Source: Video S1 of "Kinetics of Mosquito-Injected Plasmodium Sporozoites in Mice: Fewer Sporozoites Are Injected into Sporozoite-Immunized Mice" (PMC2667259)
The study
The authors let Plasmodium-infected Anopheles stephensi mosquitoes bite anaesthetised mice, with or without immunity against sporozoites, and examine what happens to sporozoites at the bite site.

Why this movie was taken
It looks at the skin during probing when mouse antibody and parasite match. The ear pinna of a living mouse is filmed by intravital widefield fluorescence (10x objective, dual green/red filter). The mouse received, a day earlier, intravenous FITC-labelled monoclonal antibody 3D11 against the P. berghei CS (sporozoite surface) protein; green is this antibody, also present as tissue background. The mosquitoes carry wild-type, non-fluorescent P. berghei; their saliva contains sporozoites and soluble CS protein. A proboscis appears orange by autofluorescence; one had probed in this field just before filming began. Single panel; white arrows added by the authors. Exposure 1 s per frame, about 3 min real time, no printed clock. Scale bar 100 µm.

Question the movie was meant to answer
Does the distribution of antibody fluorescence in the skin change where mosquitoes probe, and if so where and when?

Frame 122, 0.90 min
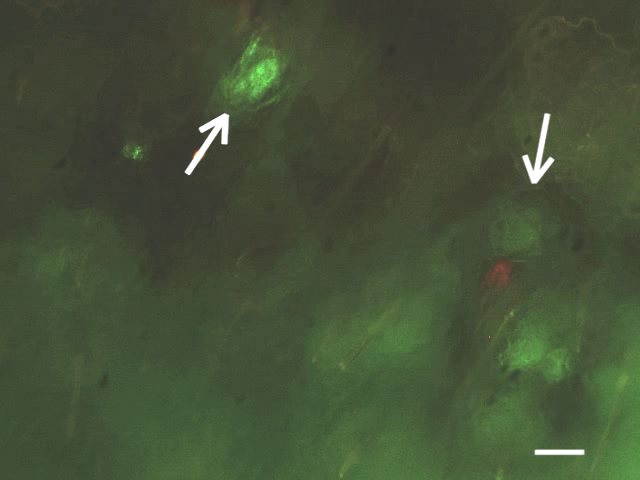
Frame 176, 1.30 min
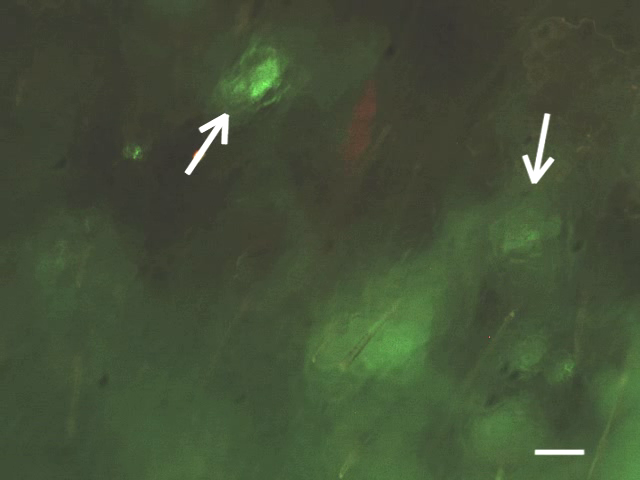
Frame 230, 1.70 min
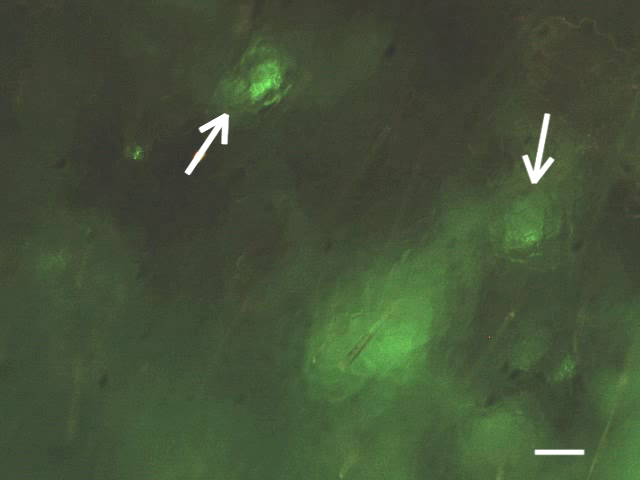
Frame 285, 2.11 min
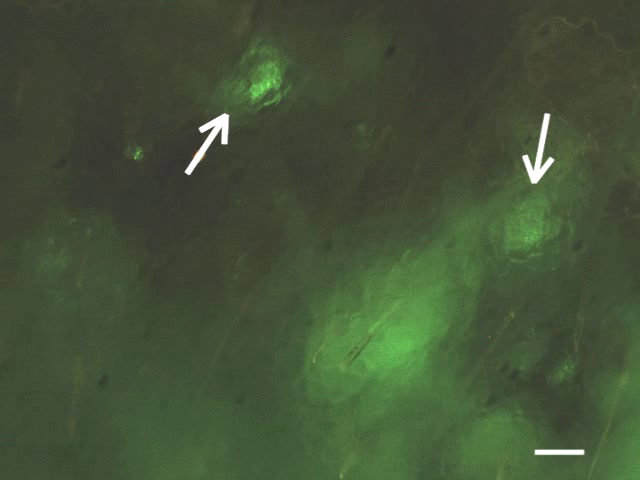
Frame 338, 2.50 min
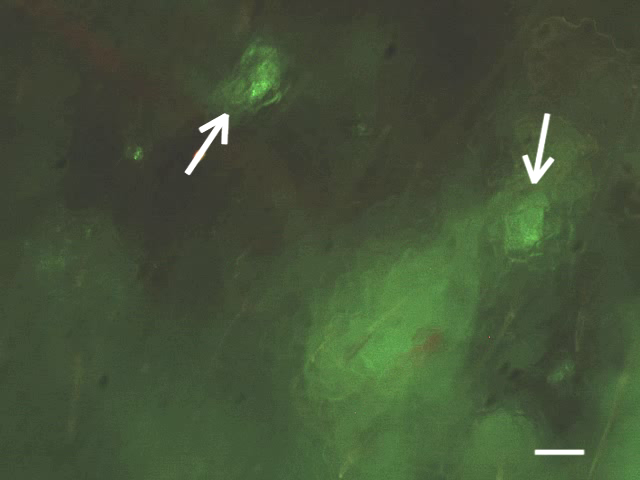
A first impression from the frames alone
One probed site gains antibody on two time scales: an instant smooth patch, then about 2 minutes of slow gain, mostly without visible mouthparts. Seen: no deposit at 0.85 min, a smooth patch at 0.90 min, a textured and streaked patch at 1.02-1.30 min, then a core that keeps brightening to 3.00 min. Over the same period the neighbouring first new patch fades and the broad glow later dims. Inference: the instant step is too fast for antibody to diffuse in, so it probably reflects ejected or displaced fluid or moved tissue. The slow, local, irreversible gain is what is expected if trapped salivary CS keeps capturing 3D11 that diffuses or leaks in. Established: whole 3D11 precipitates CS in solution. This is the strongest sign in the movie of a precipitin-like reaction starting in skin within tens of seconds.

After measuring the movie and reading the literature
One bite deposit grows in steps; others fade
In one film of skin probed by infected mosquitoes, 1 of 8 bright green antibody spots jumped, partly faded, jumped again when mouthparts crossed it, and then rose slowly with no mouthparts visible there; whether antibody was being caught by parasite protein, or antibody-rich fluid or skin was simply moving, was not tested.

The decisive test is missing. Showing that antibody is caught at a bite needs a fluorescent antibody that does not bind CS, and an inert tracer, at infected bites; neither was filmed. What follows concerns one site in one film.

The skin is loaded with green anti-CS antibody. At the second arrowed site a patch appears over two or three exposures (e20-e22) as a mouthpart tip lies just below it, a step twice the largest in 600 random discs. It then loses over a third of its integrated excess. Mouthparts cross the spot at e27-e29 and touch its edge at e40-e42; after the first revisit the patch jumps again. The first reader missed the fade and both revisits, so part of the 'slow gain' is a second step.

A contact-free rise remains. In e44-e62 no red is detectable within 60 px, yet the core gains 20 grey levels a minute while distant dermis fades. It is not just sharpening at first: in the half facing away from the broad glow, signal rises out to 60 px. After about e57 that half falls at every radius, and some sharpening is measurable. So brightening to the very end is secure only for the core's raw mean.

The count speaks against a general sink. Of eight green areas tracked, only this one gains clearly in that window; most fade, the broad glow fastest. The other arrowed site rose for eleven exposures early on, then faded, with a noisy late rebound.

Capture of 3D11 by trapped CS protein fits this site, and probe points in the heterologous and uninfected films show no gain, though probes are few. The paper's Protein A staining supports complexes at homologous bites, but not when they form. Seepage of antibody-rich fluid, deposits from unseen mouthparts, or skin bulging into focus explain the film about as well. I give capture 0.35. Precipitation by cross-linking is untested.

Timing is uncertain: Fig 5 labels as 19 s a frame that the movie clock puts at 47-51 s.

The paper already shows this deposit, calls it an apparent immune complex and says it reached full intensity at 3 min. Later correspondence debates relevance, not kinetics. What is left is a detailed time course of one deposit: useful for designing a controlled repeat, not a new finding about immunity.

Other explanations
1) Antibody-rich plasma or tissue fluid seeping to the puncture (0.25). For: IV antibody fills the tissue; the broad glow rises 98 to 146 and falls to 115, so green moves reversibly; probing can cause extravasation. Against: no gain at control probe points, which are few.
2) Repeated deposition by mouthparts, including out-of-focus ones (0.15 as sole cause). For: visits at e27-29 and e40-42; the legend mentions probosces out of the field of focus. Against: gain in e44-e62 with no detected red; a strongly defocused proboscis could be missed.
3) Skin bulging or refocus, or changing haze (0.25). For: smooth then textured patch with wrinkle-like edges; abrupt tissue darkening at lower right as the first new patch formed; sharpening; late fall of surroundings. Against: integrated rise in the half away from the glow to about e57; in-plane drift small.
4) Bleaching or display scaling: rejected as cause, far dermis falls 89 to 79.
5) Autofluorescence: unlikely; red/green slope 0.32 is near the glow's 0.36.

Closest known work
Nearest: PMC2667259 (source, opened) - same deposit, same immune-complex reading, endpoint only. What is left as new: kinetics at one site (step, partial fade, step after a revisit, contact-free rise) and the fading of other deposits. PMC6737240 (opened): Vanderberg letter restating that complexes trap sporozoites in dermis; no kinetics. PMC6737248 (opened): reply, no agglutination seen at 6-25 times lower antibody with needle inoculation. PMC3521732 (passages opened): Anopheles probing, extravasation, white area at the proboscis in saliva-immunised mice; no labelled anti-CS antibody. PMC8033530 (passages opened): anti-CSP antibody slows sporozoites in skin; no antibody deposit imaged in those passages. PMC6247089, PMC11828480: search abstracts only.

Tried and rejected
Drift: upper-right shift under 1 px, left up to 1.7 px. Duplicate frames: reduced to 68 exposures. Bleaching/scaling: wrong sign. Pure refocus: contradicted to about e57, not later. Two clean time scales: an exponential (81 +/- 22 s) beats a line only moderately (695 vs 970) and omits the fade and second jump. Generality within S1: failed, 1 of 8; the other arrowed site rises early (118 to 149, e1-e11) then fades, and its late rebound is noisy (e51-62 +22 +/- 5.6), coinciding with shape changes I did not resolve. S2 polygons near (500,280): no rise, 9.4 to 7.7. S3 bright domes: present at frame 1, fade.

